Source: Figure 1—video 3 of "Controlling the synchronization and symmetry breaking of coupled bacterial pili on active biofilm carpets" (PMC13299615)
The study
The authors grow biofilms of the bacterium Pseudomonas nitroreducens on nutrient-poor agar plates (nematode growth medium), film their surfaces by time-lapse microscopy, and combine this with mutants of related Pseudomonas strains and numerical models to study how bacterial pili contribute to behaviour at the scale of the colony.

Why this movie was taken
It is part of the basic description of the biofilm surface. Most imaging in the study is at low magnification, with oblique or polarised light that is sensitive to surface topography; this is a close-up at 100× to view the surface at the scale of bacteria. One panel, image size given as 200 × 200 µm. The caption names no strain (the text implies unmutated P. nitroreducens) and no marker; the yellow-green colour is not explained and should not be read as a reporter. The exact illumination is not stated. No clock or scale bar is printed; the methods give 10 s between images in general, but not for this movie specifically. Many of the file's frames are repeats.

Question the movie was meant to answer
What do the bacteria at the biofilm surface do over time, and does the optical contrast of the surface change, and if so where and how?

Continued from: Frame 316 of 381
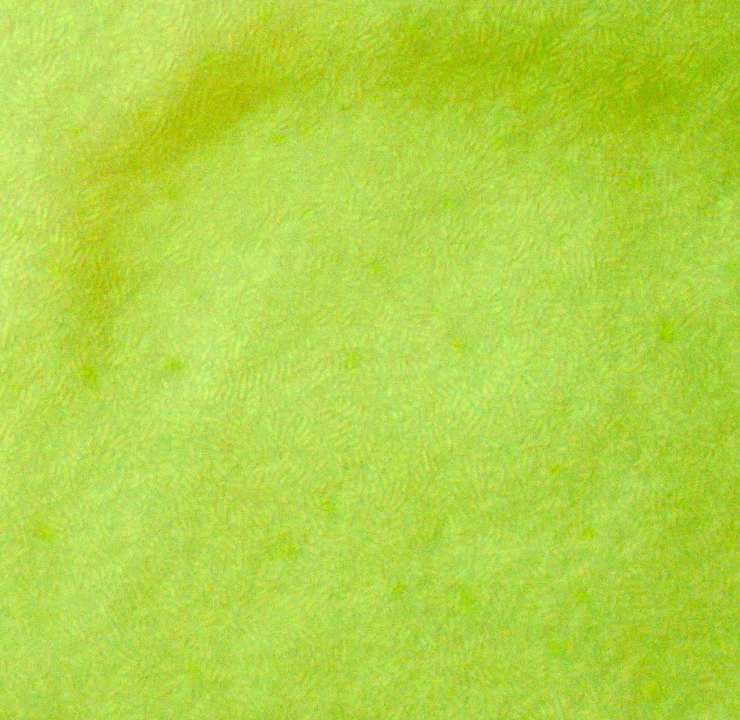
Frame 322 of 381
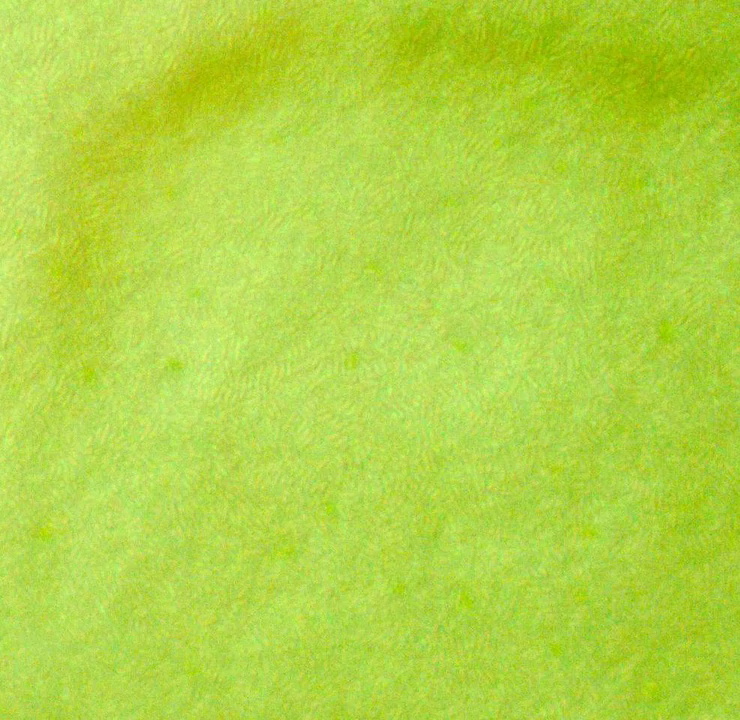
The bacterial layer still passes the deformation outward, with the lagging arm now moving at least as much as the rest. The arm and the bend beside it advance roughly 5-7 µm, mostly late in the interval, and the middle about 5 µm. Cells along the arm's inner edge return to the paler tone. The arm's tail slides past the dark spot where it had ended, so the spot was not anchoring it.

The paler stretch beside the bend still looks like a gap, but the cells there remain as strongly darkened as their neighbours, so the front is unbroken. Its sections keep similar directions and nearly similar pace, which fits coupling between neighbours through pili, matrix or both.

Behind the arm's tail, the small paler patch near the turning point strengthens. It lies where the layer was already dull earlier in the front's passage, and it could be the surface rebounding or the next part of the wave. Aligned rods in the interior still hold their places.

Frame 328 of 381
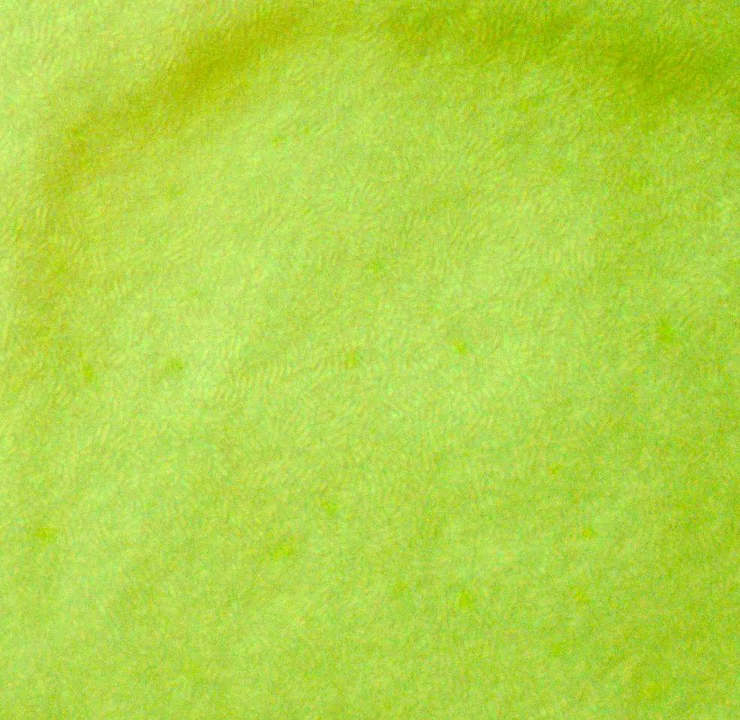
The deformation still spreads through the bacterial layer, fastest in the arm and the bend. Both advance roughly 7 µm and the middle about 6 µm, so no section stalls. The middle's darkest part hardly shifts because it is running into the edge of view, but cells along its inner edge recover as before. Cells in the wake of the arm and bend regain the paler tone.

The arc remains unbroken in the part still visible. Small differences in pace suggest that local conditions matter: uneven pilus pulling, patchy matrix stiffness, or fluid moving below could each contribute.

The paler patch behind the arm's tail about doubles in area and becomes clearly paler than the recovered interior. It therefore looks less like simple recovery and more like a new slope forming beside the turning point. Striped rods inside the arc keep their places to within about 0.3 µm, so this too develops without visible rearrangement.

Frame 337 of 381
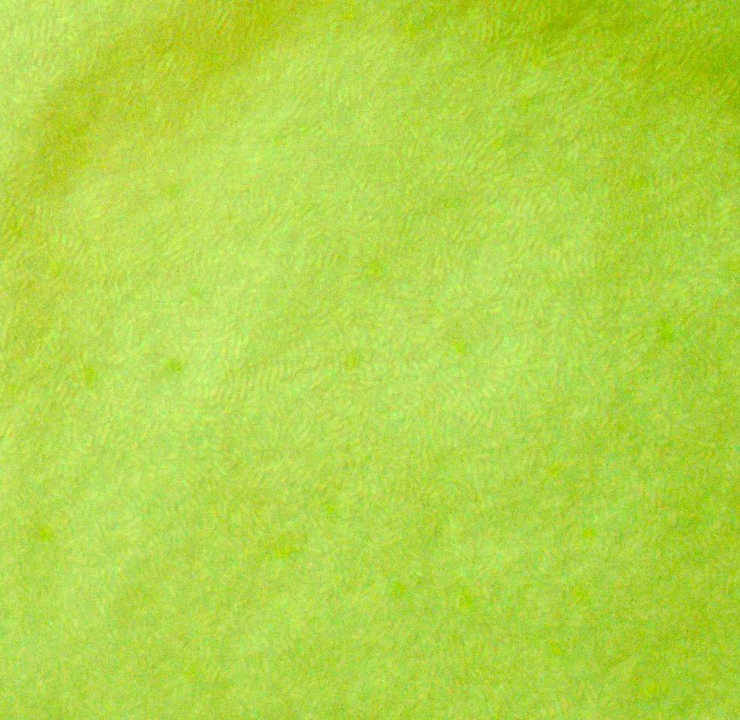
The bacterial layer is still passing the deformation outward, but much of the front is now leaving the field. Cells in the arm's lower stretch regain most of the paler tone as its dull band reaches the edge of view. The bend's rear edge advances about 8-9 µm and the middle's about 13 µm, while on the far flank the dull tone retreats toward the corner. These sections grow thinner mainly because their leading side is already out of view, so the front is not necessarily dying.

Beside the turning point, the paler patch keeps brightening and now measures about 15-20 µm across. It marks a small part of the layer that is tilting opposite to the dull front that crossed nearby shortly before. If one side of the wave looks bright and the other dull, this may be the inner end of the front coming round again.

The striped rods in the recovered interior keep their places, so the layer again settles without visible rearrangement. Pilus pulling and passive relaxation of the matrix both remain possible.

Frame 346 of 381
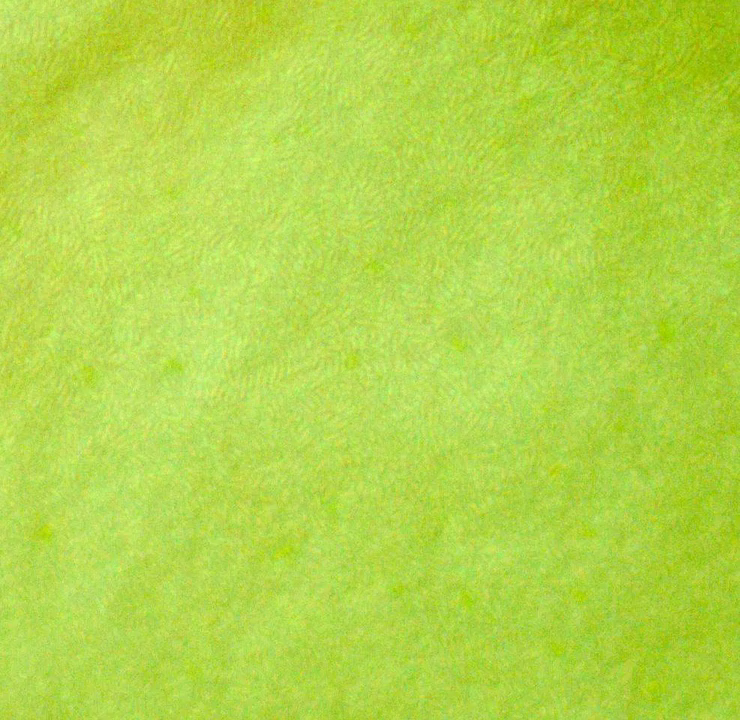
The bacterial layer keeps relaxing behind the outgoing front while the paler patch beside the turning point grows. The former bend moves outward by about 9 µm, a little slowly at first and faster afterwards, but without stopping. Its inner part recovers as it goes, leaving a narrower dull streak near the field's edge. The arm advances about 7 µm and is almost gone. The middle reaches the edge of view, and the far flank's dull tone retreats further into its corner.

The paler patch strengthens further, and it now stands out because most of the front around it has left. It stays close to the point from which the dull arc once unwound, rather than following the arc outward.

The pale interior widens, and the central striped rods hold their places to within about 0.3 µm. Local speed changes of this size could come from uneven pilus pulling or patchy stiffness, and do not by themselves show a threshold or sudden yielding.

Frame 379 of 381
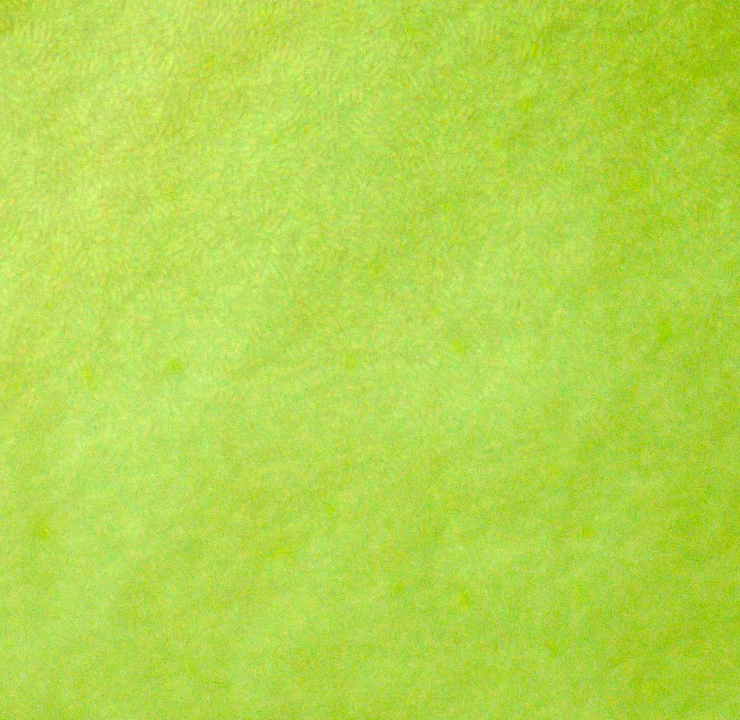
The bacterial layer finishes one wave cycle and appears to start the next. The last dull streak retreats into the corner of the field and shrinks to a trace, and the cells it crossed become as pale as the interior or paler. The opposite flank stays dull in its corner, as it was at the start, so that shading is probably permanent slope or illumination.

Meanwhile the paler patch beside the turning point more than doubles in area, to about 30 µm long. It lies in nearly the same place as the bright band at the start of the movie, and reaches almost the same contrast. The front has therefore probably circled once around that point, and its inner end is beginning another turn.

Rods blur across the half of the layer away from the exit corner, most likely through a slight focus shift. They can still be matched, and they lie within about 0.6 µm of their positions at the start of this interval. Over the movie, a shape change crossed a layer of cells that leaned slightly and came back. Pili relaying tension between neighbours would fit; testing that needs pilus mutants, since matrix elasticity or fluid flow remains possible here.

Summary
The *P. nitroreducens* biofilm surface is a confluent layer of aligned rods that carries a travelling deformation without lasting cell transport. What first looks like two disturbances is probably one rotating front, a spiral wave. A bright band swings round one end (frames 1-211). A dull streak appears at that end at about frames 124-133, meets the band's inner end by about 181-211, and opens into an arc nearly as wide as the field (298-328). By 379 it has almost left, and a new bright patch has formed where the band lay at frame 1. Arrival times run once around a point near one side of the field, so the front completes almost one turn.

Each distinct image is shown three times, regularly, so relative pace is reliable. The front moves about 0.9 µm per file frame, or 2.6 µm per new image. If images are 10 s apart, as the methods give in general, that is about 15 µm per minute, and one turn takes slightly over 20 minutes.

Rods return to their places, with a net shift of about 1 µm or less over the movie, including overall drift. As the front passes they shift about 0.25-0.3 µm in its direction of travel and come back. Cells probably tilt or lift in turn. Type IV pili in related species can pull and could relay such tension. Matrix elasticity or fluid movement remains possible, and pilus activity was not visible here.

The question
Bacteria stay in aligned patches with no lasting displacement, but lean briefly forward as the front arrives; compare rods in frames 1, 211, 280 and 322. Optical contrast does change, as a travelling front: bright at 46, 115 and 163, with a dull part beginning at the turning point by 133-163, lengthening at 211, arcing outward at 280 and 316, and nearly gone at 379, when a bright patch has returned at the starting site. Cells regain approximately their earlier tone behind it. So the contrast pattern travels while cells stay. The movie does not show surface height, confirmed timing or cause. Blur at 87-145 and at 361-379 is probably focus; rods could still be matched there.

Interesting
1. The front turns about a fixed region and its inner end seems to start again (frames 337-379 against frame 1). This fits a self-sustaining spiral, with no outside trigger needed. Moderate confidence, because only about one turn was filmed. The study's wider-field movie of the biofilm surface (Figure 1—video 1) shows many spiral fronts. A recording of several turns would test whether the centre stays put and the period is constant.

2. Bright and dull parts are probably the same slope seen under light from one side. They join into one curve, and in the study's moisture movie (Figure 3—video 1) single rings are bright on one side and dark on the other. Fairly high confidence, although illumination here is unstated. Rotating the light, or measuring height by interferometry, would confirm it.

3. The brief forward shift of rods points along the local direction of travel in both bright and dull parts: all 119 regions measured here, and all 50 in the study's closer view (Figure 1—video 6, about 0.35 µm). A cell pulled or tipped toward neighbours ahead would do this, but so might an apparent shift from a changing surface angle. Moderate confidence. Tracking single labelled cells in three dimensions, and comparing mutants lacking pili or pilus retraction, would separate these.

